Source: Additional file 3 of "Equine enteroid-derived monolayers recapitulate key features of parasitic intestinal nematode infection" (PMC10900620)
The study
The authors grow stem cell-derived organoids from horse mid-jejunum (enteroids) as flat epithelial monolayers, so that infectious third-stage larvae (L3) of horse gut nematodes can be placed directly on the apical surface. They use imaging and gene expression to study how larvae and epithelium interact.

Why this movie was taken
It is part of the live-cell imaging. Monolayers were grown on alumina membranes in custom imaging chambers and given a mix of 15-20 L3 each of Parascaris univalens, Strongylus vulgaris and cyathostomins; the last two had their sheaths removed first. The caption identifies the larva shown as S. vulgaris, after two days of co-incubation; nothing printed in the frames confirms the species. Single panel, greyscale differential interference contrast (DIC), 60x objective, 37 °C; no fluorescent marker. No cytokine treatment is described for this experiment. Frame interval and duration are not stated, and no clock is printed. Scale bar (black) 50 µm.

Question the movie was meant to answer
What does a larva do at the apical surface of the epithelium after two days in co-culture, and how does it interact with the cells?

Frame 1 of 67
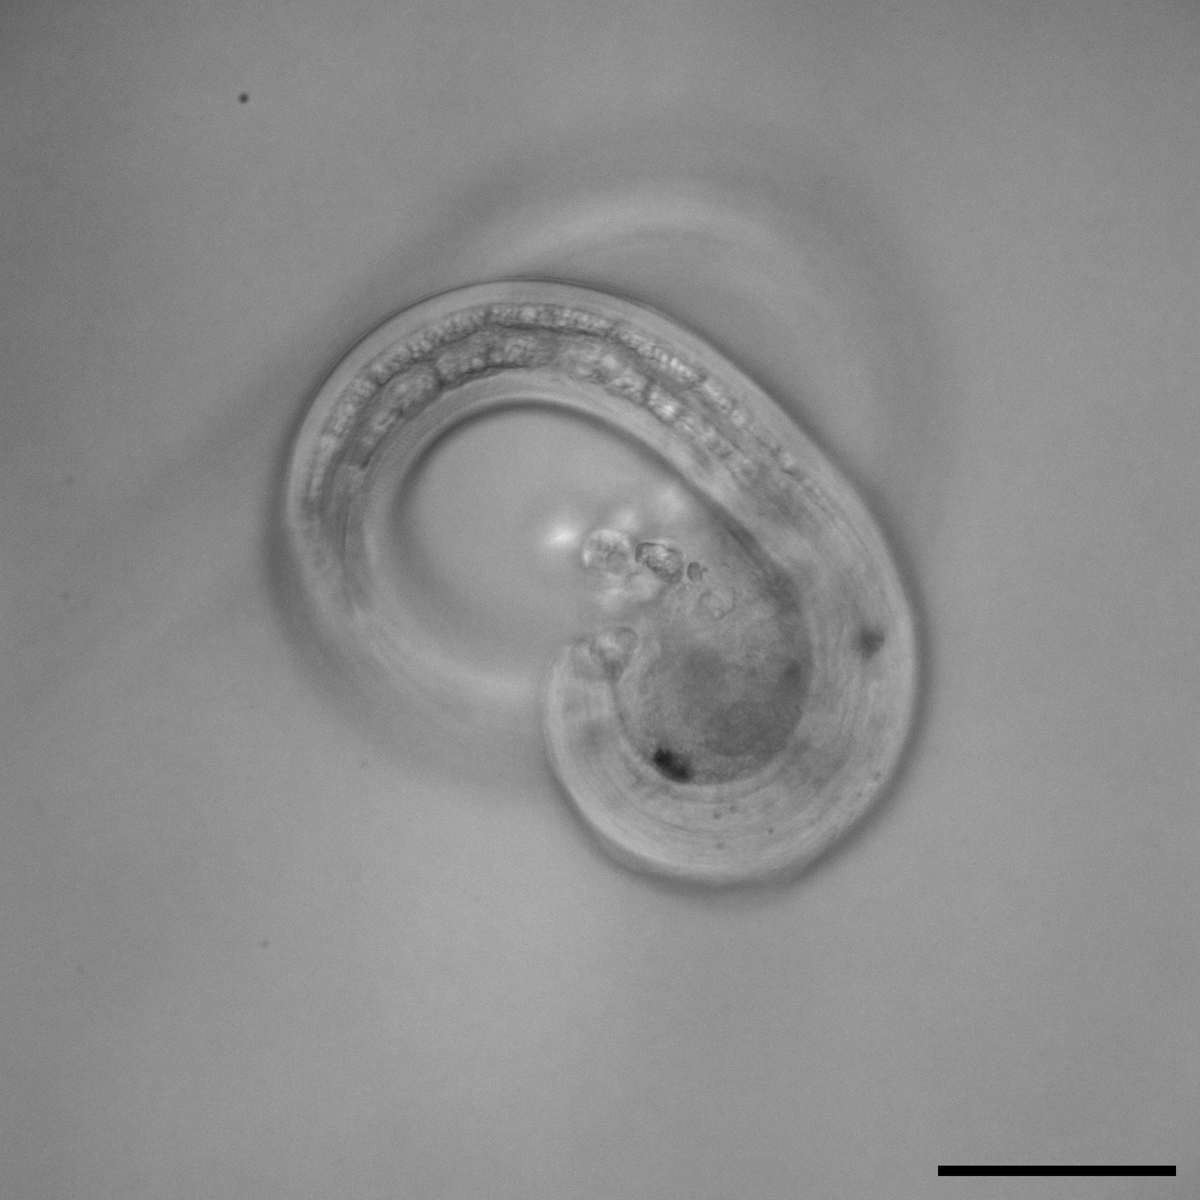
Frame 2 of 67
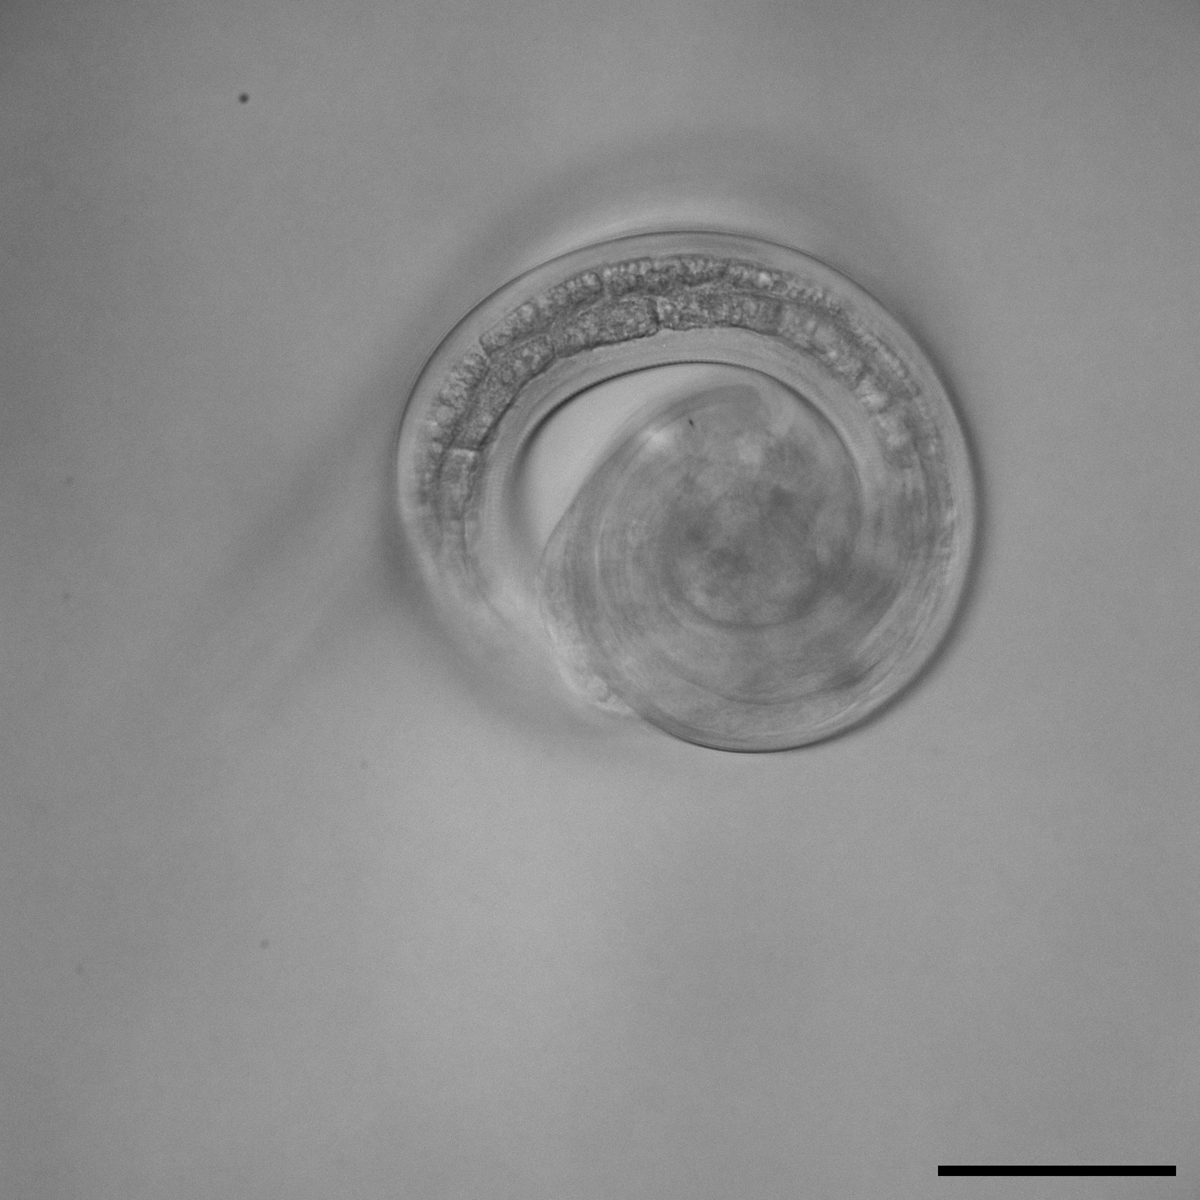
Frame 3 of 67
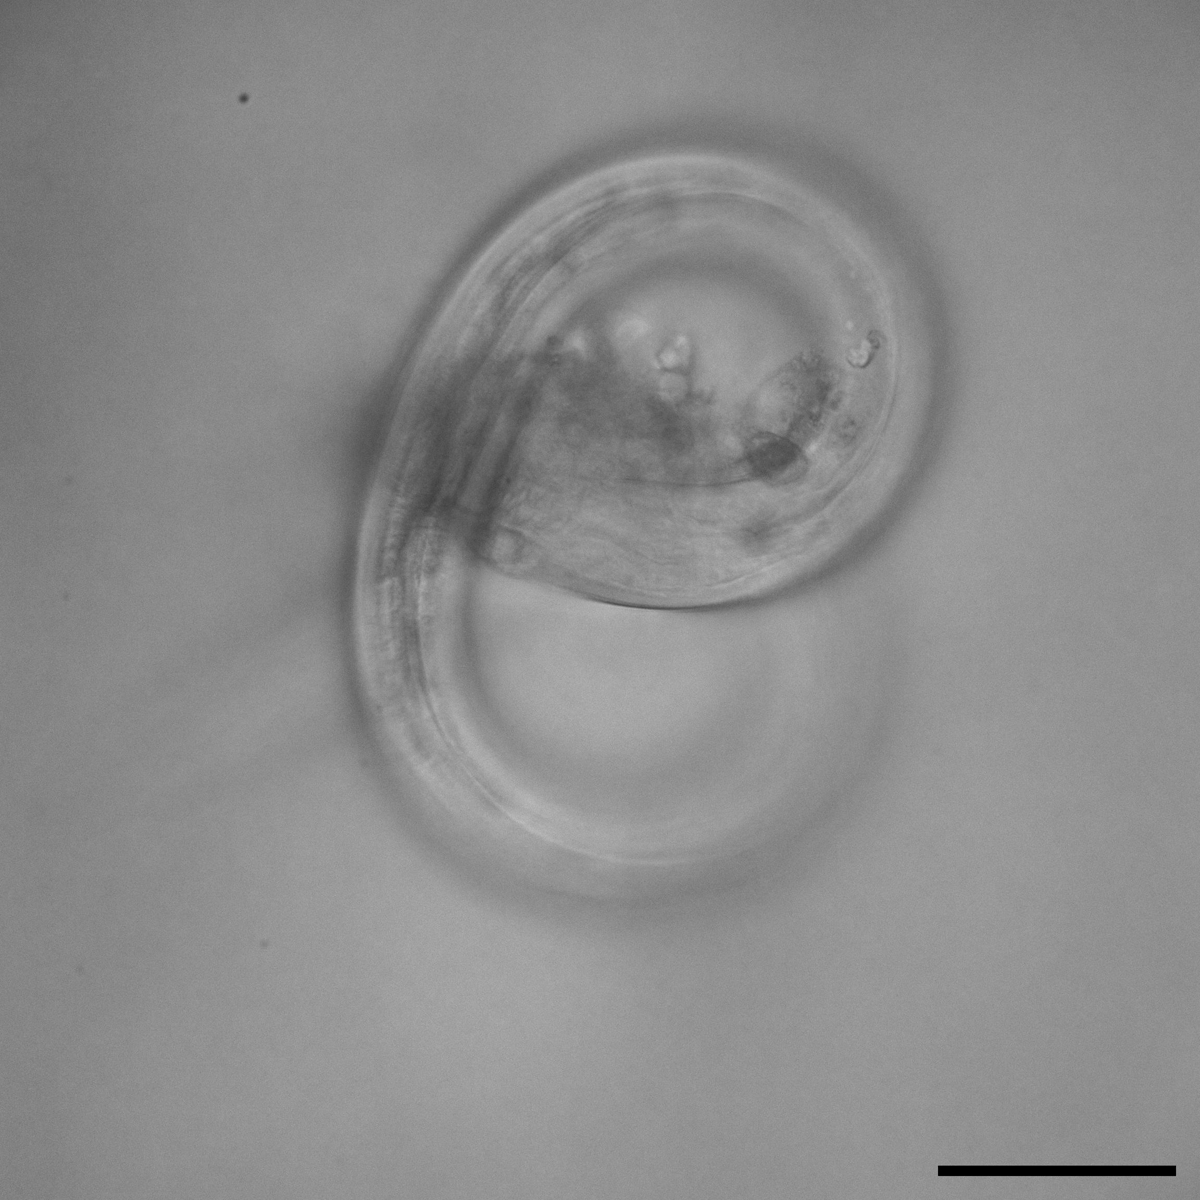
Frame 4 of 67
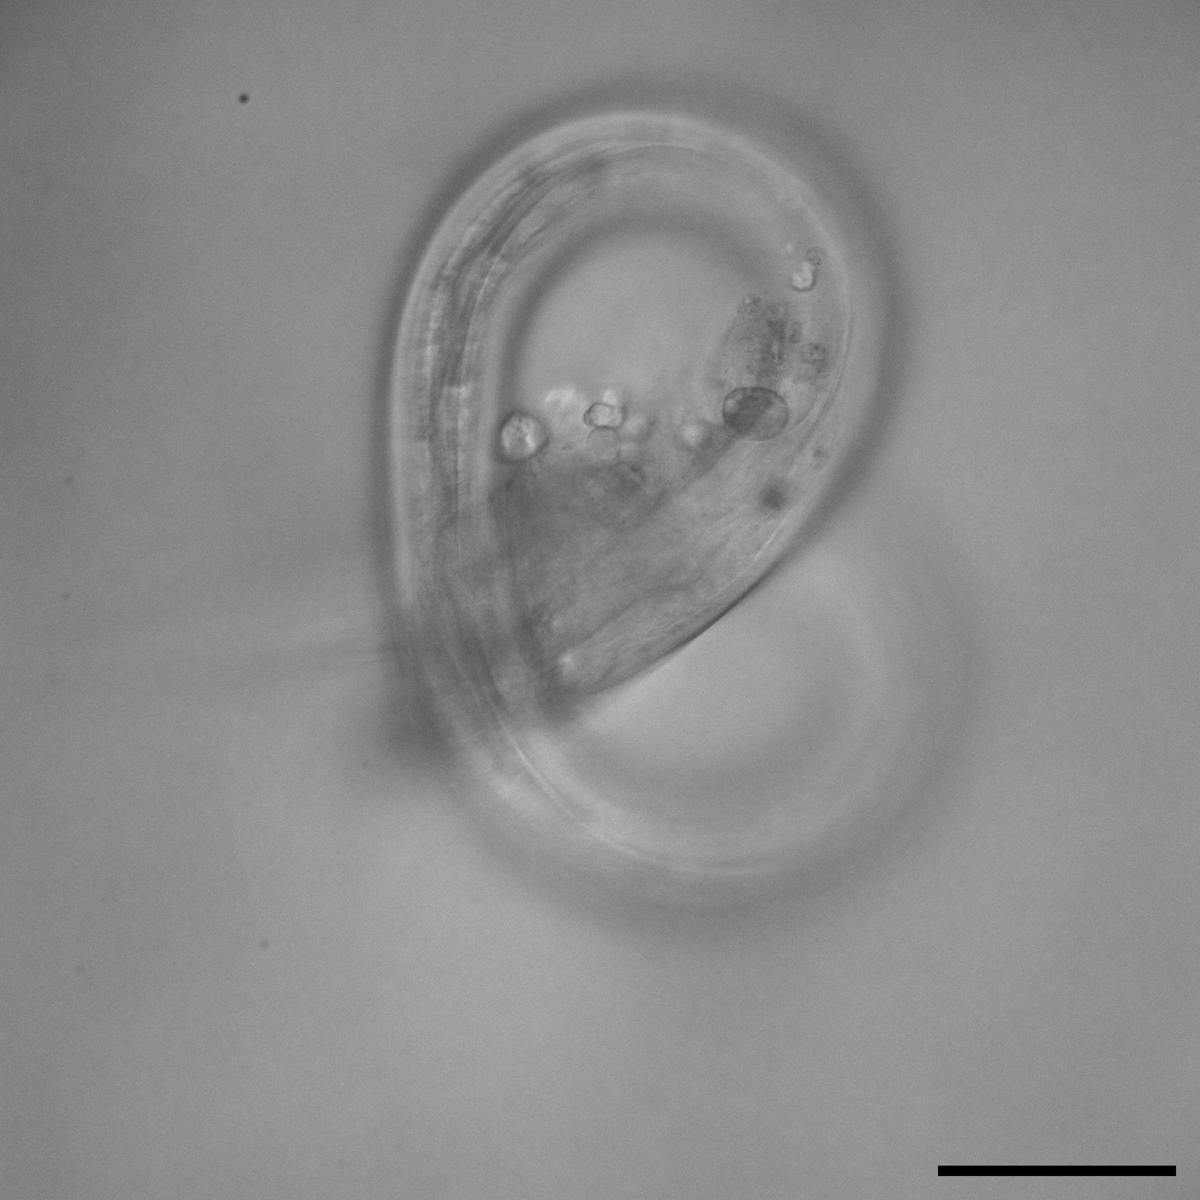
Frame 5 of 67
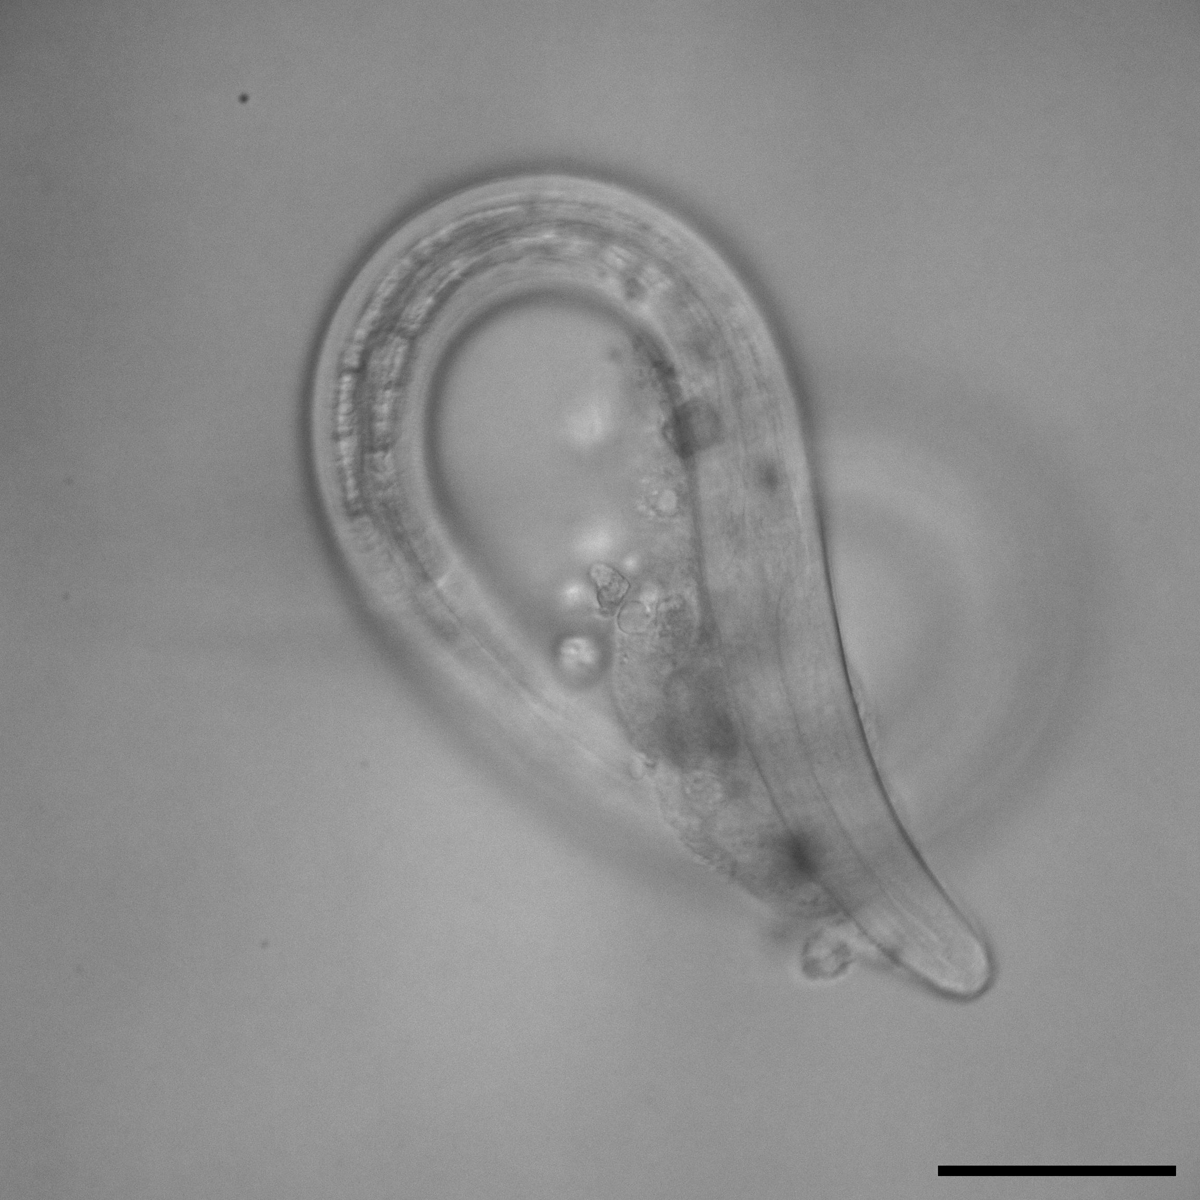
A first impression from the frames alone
The larva carries a persistent, patterned load of cells on its cuticle, densest near the head. Seen: rounded cells and granular material follow the front limb through coils, rest and fast swings (5-9, 21-40, 53, 61-67), and a smooth-edged veil rides the other flank (12-16, 42-44, 55). The rear limb carries only scattered bodies (16-42, 57-61). Established: nematodes release secretions through anterior openings such as the amphids and excretory pore, and enteroid cultures can make mucus and shed cells. Inference: the head-biased pattern suggests either local stickiness from anterior secretions or a head that worked within the epithelium and came away with cells. The first would be passive coating and the second would be host damage, so telling them apart bears directly on the study question. Frame 1 is already loaded, so the origin is unseen.

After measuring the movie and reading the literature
Worm larva carries gut-cell debris near its head
One larva, captioned as a horse bloodworm and swimming above cultured horse gut cells, carries a lasting load of cell-like bodies and debris on the front part of its body, something the paper already reports and leaves unexplained.

The tests that would say why this larva carries cells were not run and cannot be run on these files: no filming from larval addition, no killed larvae, no cell-free or shed-cell suspension, no stains. What follows is firm on what is seen in one larva and open on cause.

A larva captioned as Strongylus vulgaris, filmed after two days with horse gut epithelium, swims and coils with round cell-like bodies and granular matter on the front of its body. I viewed all 67 frames; load is visible in every one, though only as a blur in two tight coils. A long rest supplies many near-identical poses, so the evidence is less than 67 separate views. A dark grain in the load lies 41 µm from the head tip, SD 7, in seven hand-traced frames. The load is attached, not an overlap in projection. It reaches about 150-180 µm back in two clumps, with a veil on the opposite flank.

The head bias holds against mid-body: in frame 10 the sharp mid-body flanks give texture of 1.0-2.0 against 6.5 in the load and 0.95 in background. That is one clean measurement; boxes in frame 9 failed because they overlapped other structure. The rear is never sharp here and carries some single bodies, but Fig 6B, probably the same larva, shows it largely bare. One correction to the first reader: the loaded side is convex in frames 10 and 64-66, so coiling does not hold the load in place.

No epithelium is resolved and the larva arrives loaded, so origin is unseen. Passive gathering of shed cells is the likeliest reading (about 55%): loose clumps occur in the other movie, and the authors saw neither penetration nor stable attachment. Against it, the P. univalens larva beside those loose clumps is clean, and S. vulgaris alone raised MUC2 only slightly, which weakens mucus as glue. Cells pulled off by a working head remain possible (about 25%).

The finding is not new. The source paper says larvae frequently carry cells or debris at the anterior end, shows it in Figs 5E, 5F and 6B, and asks whether it reflects foraging, damage or something else. Elsewhere, neutrophil traps clasp mainly the anterior of Haemonchus larvae. This movie adds only side, layout and persistence, in one animal.

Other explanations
1. The head works on the epithelium and pulls cells away: about 25%, untested here because no epithelium is visible. FOR: authors describe probing; altered cells often underlie strongyle larvae at 48 h; the smooth-edged veil could be a sheet fragment. AGAINST: no contact, gap or pickup in any of 67 frames; authors saw no penetration; the dark smooth area beside the strongyle in Fig 5E is ambiguous because dark areas also occur in controls.
2. Secretions from an anterior opening actively glue cells: about 15%. FOR: load lies within the front 180 µm or so. AGAINST: no pore or secretion was identified, nothing was stained.
3. Matrigel or fecal-culture residue as glue: about 5%, no direct evidence; the dark grain could be such residue.
4. Focus or overlap illusion: rejected, the grain keeps its body position within 28-50 µm in 7 poses and clumps move with the larva.
5. Held by coiling only: rejected, load stays in reverse-bent frames 10 and 64-66.

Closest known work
Nearest: PMC10900620, the source paper (opened): same phenomenon in text and figures, same open question. Left as new: only side, layout and persistence through bending, in one larva.
PMC4661960 (opened, passages): Haemonchus contortus L3 with bovine neutrophils; clasp-like traps stick mainly to the anterior part. Same: front-biased host-derived load on a strongylid L3. Differs: leucocyte DNA nets, no epithelium.
PMC3205022 (opened, passages): Trichinella spiralis larvae probe with their heads, penetrate gut epithelial cells and leave trails of damaged cells. Differs: true invasion; no load on the larva in the passages read.
PMC12921257 (opened, passages): review citing the source paper for morphology and MUC2; anterior debris not mentioned in passages read.
PMC8976045 (not opened, abstract only): Trichuris muris larvae degrade mucus and invade caecaloids.

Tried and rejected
Automatic grain tracking worked in only about 17 of 67 frames, so distances were hand-traced in 7. Frame 9 texture boxes (2.1 and 5.5) overlapped cuticle or load and do not support the head bias. Whole-body loading cannot be scored because the rear is always out of focus; Fig 6B was used instead. Eight literature searches gave only the source paper and neutrophil-trap work as close matches.

